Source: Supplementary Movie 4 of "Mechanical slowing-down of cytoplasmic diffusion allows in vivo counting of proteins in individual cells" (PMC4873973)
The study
The authors built a microfluidic device that presses live E. coli cells between a glass coverslip and a flexible PDMS membrane for imaging, and asked how fluorescent proteins in the cytoplasm move in pressed and unpressed cells.

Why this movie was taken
It is an example of FRAP (fluorescence recovery after photobleaching) in the unpressed condition, a cell lying on an agar pad. Cells were treated with cephalexin (20 µg/ml, about 30 min), which elongates them, so that FRAP could be measured. They express a freely cytoplasmic fluorescent protein; the methods say GFP or RFP (mKate2 is the RFP named), and which one is filmed here is not stated. One grey-scale epifluorescence panel; brightness reports the fluorescent protein. A focused laser pulse (100 ms in the methods) is aimed at one cell pole, here the 12 o'clock position, and appears as a brief bright spark. The movie plays in real time; frame interval not given. Effective magnification 150×, no scale bar or clock. The green strip at the right edge is not explained.

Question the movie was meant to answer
After bleaching at one pole, how does fluorescence along the cell change over time?

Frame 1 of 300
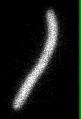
This is a single living E. coli cell, lengthened by cephalexin, which is known to inhibit the septum-building enzyme PBP3 (FtsI), so the cell keeps elongating without dividing. Its cytoplasm is crowded with ribosomes, proteins and the nucleoid, and has no motor-driven transport like that of eukaryotes. A small free protein is therefore expected to spread mainly by diffusion, at about 3–14 µm²/s for GFP in other E. coli FRAP work (PMC3182251), which would carry it along a cell this long within seconds.

The laser will irreversibly destroy fluorophores at one pole. Synthesis and maturation of new protein take minutes, so any recovery within seconds must come from intact molecules arriving from the rest of the cell, whose own signal should fall. The extra length, about 12 cell widths, makes that exchange slow enough to follow.

The cell now appears to be in its pre-bleach state: no laser spark is visible, and the reporter fills the gently curved filament from pole to pole. Near mid-length the cell is about a tenth dimmer than on either side, perhaps a shallow waist. Cephalexin is known to block ongoing constrictions as well as new ones (PMC7343993), so this may be a division site stalled early. No dark gap marks a closed septum, though a single frame cannot prove that protein moves through. The fine speckle is probably camera noise rather than protein clusters.

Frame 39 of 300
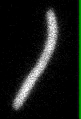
The cell is still at its pre-bleach steady state, with the reporter's distribution holding from pole to pole and neither a spark nor a bleached zone visible. Individual proteins are presumably wandering constantly through the cytoplasm, but their exchange is balanced and so invisible in bulk fluorescence. The laser is needed to reveal it by marking one group of molecules as dark.

The whole cell loses only about 1% of its signal over these frames, so the illumination used for imaging is bleaching little, and a later large loss at the target pole could be credited to the pulse. The speckle rearranges at random from frame to frame, which supports the earlier reading of noise rather than lasting clusters.

The dip near mid-length persists, and the cell is about 8% narrower there, so it is a real, shallow waist holding less cytoplasm rather than flicker. The target half is also a few per cent dimmer than the far half. A freely diffusing protein should even out its own concentration, so both probably reflect cell thickness, focus or illumination, and recovery should be judged against this baseline rather than against perfect uniformity.

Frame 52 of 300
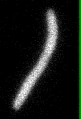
The cell did not visibly change: the reporter still fills the filament in its pre-bleach pattern, with no laser spark or new dark zone. The target pole looks marginally fainter now than at the previous note, but the difference is no larger than the flicker between neighbouring frames, so I would not read it as bleaching or as protein leaving that end.

The cell also keeps its length, bend and position. Elongation under cephalexin normally takes minutes to become noticeable, so over a span this short the cytoplasm is effectively a compartment of fixed shape. A later change in the signal along its length could then be assigned to bleaching and protein movement rather than to growth or a shifting cell.

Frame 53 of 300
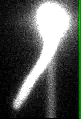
The cell is now receiving the bleaching pulse at its target pole, where intense excitation is presumably driving fluorophores through so many cycles that many suffer irreversible chemical damage. Their protein should stay in the cytoplasm and keep moving, but dark. The saturated glare hides the pole, so it shows neither swelling there nor how much reporter has been lost.

The reporter also brightens along the filament, fading toward the far pole, which stays closest to its pre-pulse level. An abrupt rise following the cell's outline fits extra excitation of protein already present, probably by stray laser light scattered or guided along the cell, rather than protein flowing in. Some weak bleaching beyond the pole is therefore possible; the faint streak outside the cell is probably optical or camera spillover.

At the GFP mobility known from other work, molecules could wander about a micrometre during a 100 ms pulse, so the dark zone may extend beyond the laser spot.

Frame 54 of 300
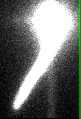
The cell is still under the bleaching pulse, so destruction and movement of the reporter are presumably happening together. Intact molecules wandering into the target pole can be bleached while damaged ones wander out, so a longer pulse can darken more protein than the pole held at any one moment.

The reporter now saturates the whole filament, including the far pole, which the previous note found closest to its pre-pulse level. Protein redistribution could brighten one region only at another's expense, so a rise along the entire cell fits more laser-excited emission, probably from stray or guided light and a larger share of the pulse falling in this exposure. The cell's apparent widening is glare, not swelling.

Mild bleaching could therefore reach the far pole too, lowering the total bright pool and the level to which the target pole can recover. Saturation still hides any dark zone. The streak outside the cell fades while the cell brightens, supporting a camera or optical origin.

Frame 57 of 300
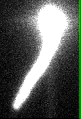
The target pole is probably running out of intact reporter under a pulse that still appears to be on. Its glare shrinks in every frame, most sharply at first and then more slowly. Such a slowing decline fits bleaching, because fewer emitters remain to be destroyed and intact molecules wandering in from the neighbouring cytoplasm partly replace those lost. A beam that is weakening would also shrink the glare, so this is not yet a clean measure of bleaching.

The filament's saturated outline also narrows next to the target pole but hardly changes toward the far pole. This suggests that emission is falling mainly near the beam, although clipping could hide losses elsewhere. The cell itself keeps its bend and far-pole position, so the narrowing is receding glare and not shrinkage.

No dark zone or recovery can be seen yet. With bleaching and diffusion overlapping for several frames, the bleached region will probably have a graded edge.

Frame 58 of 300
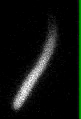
The pulse has ended, and the cell now holds a gradient of intact reporter: the target pole keeps only about 4% of its pre-pulse signal, the signal climbs gradually through the bend, and the far third is still at about 94–100%. The glare vanishes within one frame, so that drop is the laser switching off, while the slower fading before it was more likely bleaching.

The whole cell has lost about a third of its bright protein. The edge of the dark zone spans roughly 30% of the cell's length, supporting the earlier expectation of a graded edge: bright molecules probably wandered into the beam and dark ones out during the pulse. Light guided along the cell may have added some bleaching near the beam, but the intact far end shows that it destroyed little there. The pole's faint signal may be protein that survived or has just arrived.

The cell keeps its outline and its bright far half, arguing against a membrane rupture, which would drain the whole cytoplasm. Random motion should now carry net bright protein toward the target pole. A matching loss from the far half would distinguish this from dark fluorophores regaining fluorescence in place.

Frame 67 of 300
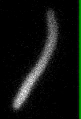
Intact reporter is now spreading down its gradient into the bleached pole. The signal, nearly absent there just after the pulse, reaches the tip within a few frames and then climbs more slowly, to more than 40% of its pre-pulse level, while the gradient flattens without disappearing. This slowing fits diffusion, since net flux falls as the gradient becomes shallower.

The far half pays for this gain: it drops most just beyond the middle, by about a sixth, and less at its end, which remains the brightest part. The cell's total signal meanwhile stays constant to within about 1%. That is the matching loss the last note asked for. It favours exchange of molecules over fluorophores recovering in place, which would have raised the total. Regions nearest the dark zone lose protein first, as expected when diffusion time grows with distance squared.

No step in brightness appears at the mid-length waist once its thickness is allowed for, which strengthens the case for one continuous cytoplasm without a closed septum. These nine frames last only about twice as long as the pulse, far too short for new protein to mature.

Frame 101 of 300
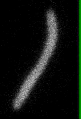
The cell has almost erased its gradient: intact and bleached proteins are now close to fully mixed along the filament. The far half dims steadily while the target pole and bend brighten, so the two ends converge on about two thirds of their own pre-pulse levels, which is the share of bright protein the pulse left in the whole cell. The end-to-end gradient decays with a time constant of about 14 frames. Most of the evening-out is therefore over by about frame 90, as expected when a shrinking gradient drives less net flux. Individual molecules presumably keep moving just as fast.

The loss now clearly reaches the far end, so the whole filament supplied the recovery, strengthening the case for exchange along one open cytoplasm. No dark patch stays behind at the target pole, which argues against a large immobile pool there. Its remaining slight dimness matches the pre-bleach baseline.

A clock based on a 100 ms pulse (about 20 ms per frame) is hard to reconcile with this. In a cell 12 widths long, so probably near 10 µm, it would imply roughly 30–40 µm²/s, above the 3–14 µm²/s found for GFP by FRAP elsewhere (PMC3182251). Each frame probably lasts longer, perhaps 50 ms or more, so mixing likely took a couple of seconds or more. No active transport is needed.

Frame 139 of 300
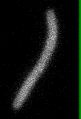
The cell has reached a new steady state in which intact and bleached reporter look fully mixed. Over these 38 frames, longer than most of the recovery took, the profile along the filament holds. The target pole does not clearly keep brightening, and any further dimming of the far half is barely larger than the flicker. Molecules presumably still cross the cell as fast as before, but bright protein now leaves each region as often as it arrives.

A sizeable slow-moving pool would probably have left the target pole creeping upward, so this plateau fits one mainly mobile population, though a small slow fraction could hide in the noise. The whole cell also shows no brightening, which argues against bleached fluorophores regaining fluorescence on this timescale. The loss from the pulse is now shared by the entire cytoplasm, and the remaining faintness at the target pole resembles the pre-bleach pattern rather than incomplete recovery.

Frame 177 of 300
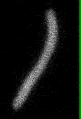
The cell did not visibly change: the reporter keeps its mixed, post-bleach profile from pole to pole, and small differences along the filament come and go within the flicker. The plateau has now held its shape for about 76 frames, roughly twice as long as the main recovery took. This strengthens the case that most of the protein is mobile and that little, if any, is trapped at the target pole.

The cell as a whole has faded by about 2% since mixing, a pace close to the slow loss under imaging light before the pulse. Slow photobleaching by that light explains it without a leak in the envelope, although this does not prove the cell is undamaged. The loss is far too small to account for the earlier dimming of the far half by almost a third, which is best credited to exchange with the bleached pole. With the gradient gone, continued molecular motion is hidden again, and information about its speed lies mainly in the brief phase right after the pulse.

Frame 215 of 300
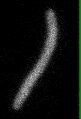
The cell did not visibly change: intact and bleached reporter stay mixed from pole to pole, and neither the target pole nor the far half shows a lasting trend of its own beyond the slow shared fading. The target pole looks a little fainter in the current frame, but it varies this much between neighbouring frames and was already the dimmer end before the pulse.

The reporter has now held this mixed pattern for about 114 frames, roughly eight times the time constant of the recovery. Any protein exchanging several times more slowly, for example by loosely binding large structures, should have produced a drift at the target pole by now, so such a fraction is probably small.

The one lasting dim segment along the filament is the shallow waist near mid-length, which the pulse and the mixing left unchanged. Because the cell is narrower there, it fits a thinner piece of cytoplasm, probably a stalled division site. No deep dark segments lie where nucleoids would, which fits a small protein that passes through or around the DNA, although blur could hide weak exclusion.

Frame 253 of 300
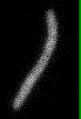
The cell did not visibly change: intact and bleached reporter stay mixed along the whole filament, and the far half, where frames differ most, shows only speckle that rearranges at random, with no lasting patch or gradient. The slight faintness of the target pole noted last time has not deepened relative to the rest of the cell, which supports reading it as flicker on top of the pre-bleach pattern.

The mixed pattern has now held for about 152 frames, while the whole cell has faded by about 4%. That slow loss is shared along the filament and runs at about the pre-pulse pace, so it is best read as photobleaching by the imaging light. Otherwise the cell behaves as a closed pool: it shows no sudden leak and does not make enough new protein to replace what the laser destroyed, as expected when synthesis and maturation take minutes. The target pole's endpoint is therefore set by the intact protein left in the whole cell. Full mobility would bring it to that shared level, not back to its original brightness.

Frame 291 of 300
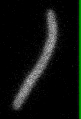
The cell did not visibly change: intact and bleached reporter remain mixed from pole to pole, and the middle of the filament, where frames differ most, shows fine speckle that reshuffles over the same shallow waist, without a new band or gradient. The mixed pattern has now held for about 190 frames, with only the slow, shared fading expected from imaging light.

The cell's response to losing fluorescence at one pole was therefore a single fast redistribution, with a time constant of about 14 frames, followed by balance. The target pole gained protein while the far half lost it, and the whole cytoplasm now shares the deficit. This is best explained by a mostly mobile protein diffusing through one open compartment. The early recovery fits simple diffusion along the filament to within the noise, but turning that fit into a diffusion coefficient needs the cell's length and a firm time scale. As an unpressed cell, it offers a reference for whether pressing slows this exchange, which this movie alone cannot show.

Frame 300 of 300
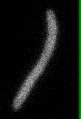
The cell did not visibly change: intact and bleached reporter stay mixed from pole to pole, and the speckle in the far half, where frames differ most, reshuffles without leaving a lasting patch. The target pole remains slightly fainter, in the same proportion as before the pulse, so I still read this as thickness, focus or illumination rather than trapped bleached protein.

The movie therefore ends with the cell in balance, about 200 frames after mixing was nearly complete. The cytoplasm has kept its shared deficit and most of its bright protein, having faded by about 5% since mixing at the slow pace seen before the pulse. That fits imaging light, with no sign of leakage or of new fluorescence making up the loss. Molecules presumably still wander between the poles, but without a gradient their traffic cancels out. Ordinary diffusion through one open compartment remains the simplest explanation, though a single cell cannot show how much mobility varies between cells.

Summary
A small free protein in the *E. coli* cytoplasm is expected to spread by random motion, without motors. This cephalexin-lengthened cell, about 12 widths long with a shallow waist near its middle, held a steady reporter profile through frame 52. The laser then destroyed fluorophores at one pole (frames 53–57), while glare hid the bleached zone. At frame 58 the cell had lost about a third of its signal: the target pole was nearly dark, and intact reporter rose gradually toward an untouched far end. By frame 67 the pole was refilling as the far half dimmed, with the total constant to about 1%. The gradient decayed with a time constant of about 14 frames and was nearly gone by frame 101. The mixed profile then held to frame 300, apart from a slow shared fading of about 5% that matches the pre-pulse loss under imaging light. The cell kept its shape throughout. Exchange of bright and bleached molecules by diffusion through one open compartment explains this best.

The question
The movie answers this clearly in kind, but only partly in numbers. After bleaching, fluorescence forms a gradient, lowest at the target pole (frame 58). It rises there while falling in the far half (frames 67–101). Both ends approach about 65% of their own original levels (frames 139–300; compare frames 1 and 215), with no deficit left at the target pole, so nearly all the protein is mobile. The opposing changes at constant total show redistribution, rather than new synthesis or fluorophores recovering in place. The diffusion coefficient remains unknown because frame interval and scale are not given. A 100 ms pulse would mean about 20 ms per frame and, for a cell near 10 µm long, roughly 30–40 µm²/s, above the 3–14 µm²/s reported for GFP by FRAP (PMC3182251). The frames therefore probably last longer, perhaps 50 ms or more, so mixing likely took a couple of seconds or more. One unpressed cell cannot show what pressing does, but in the paper's pressed example (Supplementary Movie 5) the gradient takes hundreds of frames to relax in a shorter cell.

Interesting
First, the cell has a lasting shallow waist near mid-length, about 12% dimmer and 8% narrower than its flanks both before and after the pulse. Protein crosses it freely, with no step in brightness during recovery (frames 58–101). It may be a division site stalled by cephalexin, which is known to block ongoing constrictions (PMC7343993). I am confident of the waist and that it is open, less so of its cause. Membrane dye and FtsZ labelling would test it.

Second, the dark zone's edge is broad, about 30% of the cell's length (frame 58), and the cell lost about a third of its reporter. Molecules cycling through the beam during the pulse probably explain both. Light guided along the cell (frame 54) is a weaker explanation, because the far end was untouched at frame 58 and the pressed example, though also lit along its length, shows a much sharper edge. The far half's later dimming is mixing. I am fairly confident. Shorter pulses, and pulses on fixed cells, would separate the two.

Third, apart from the waist, no deep dark segments appear where nucleoids would lie, so DNA probably excludes this small protein little. I have low to moderate confidence, given blur. DNA staining and a larger fusion protein would test it.

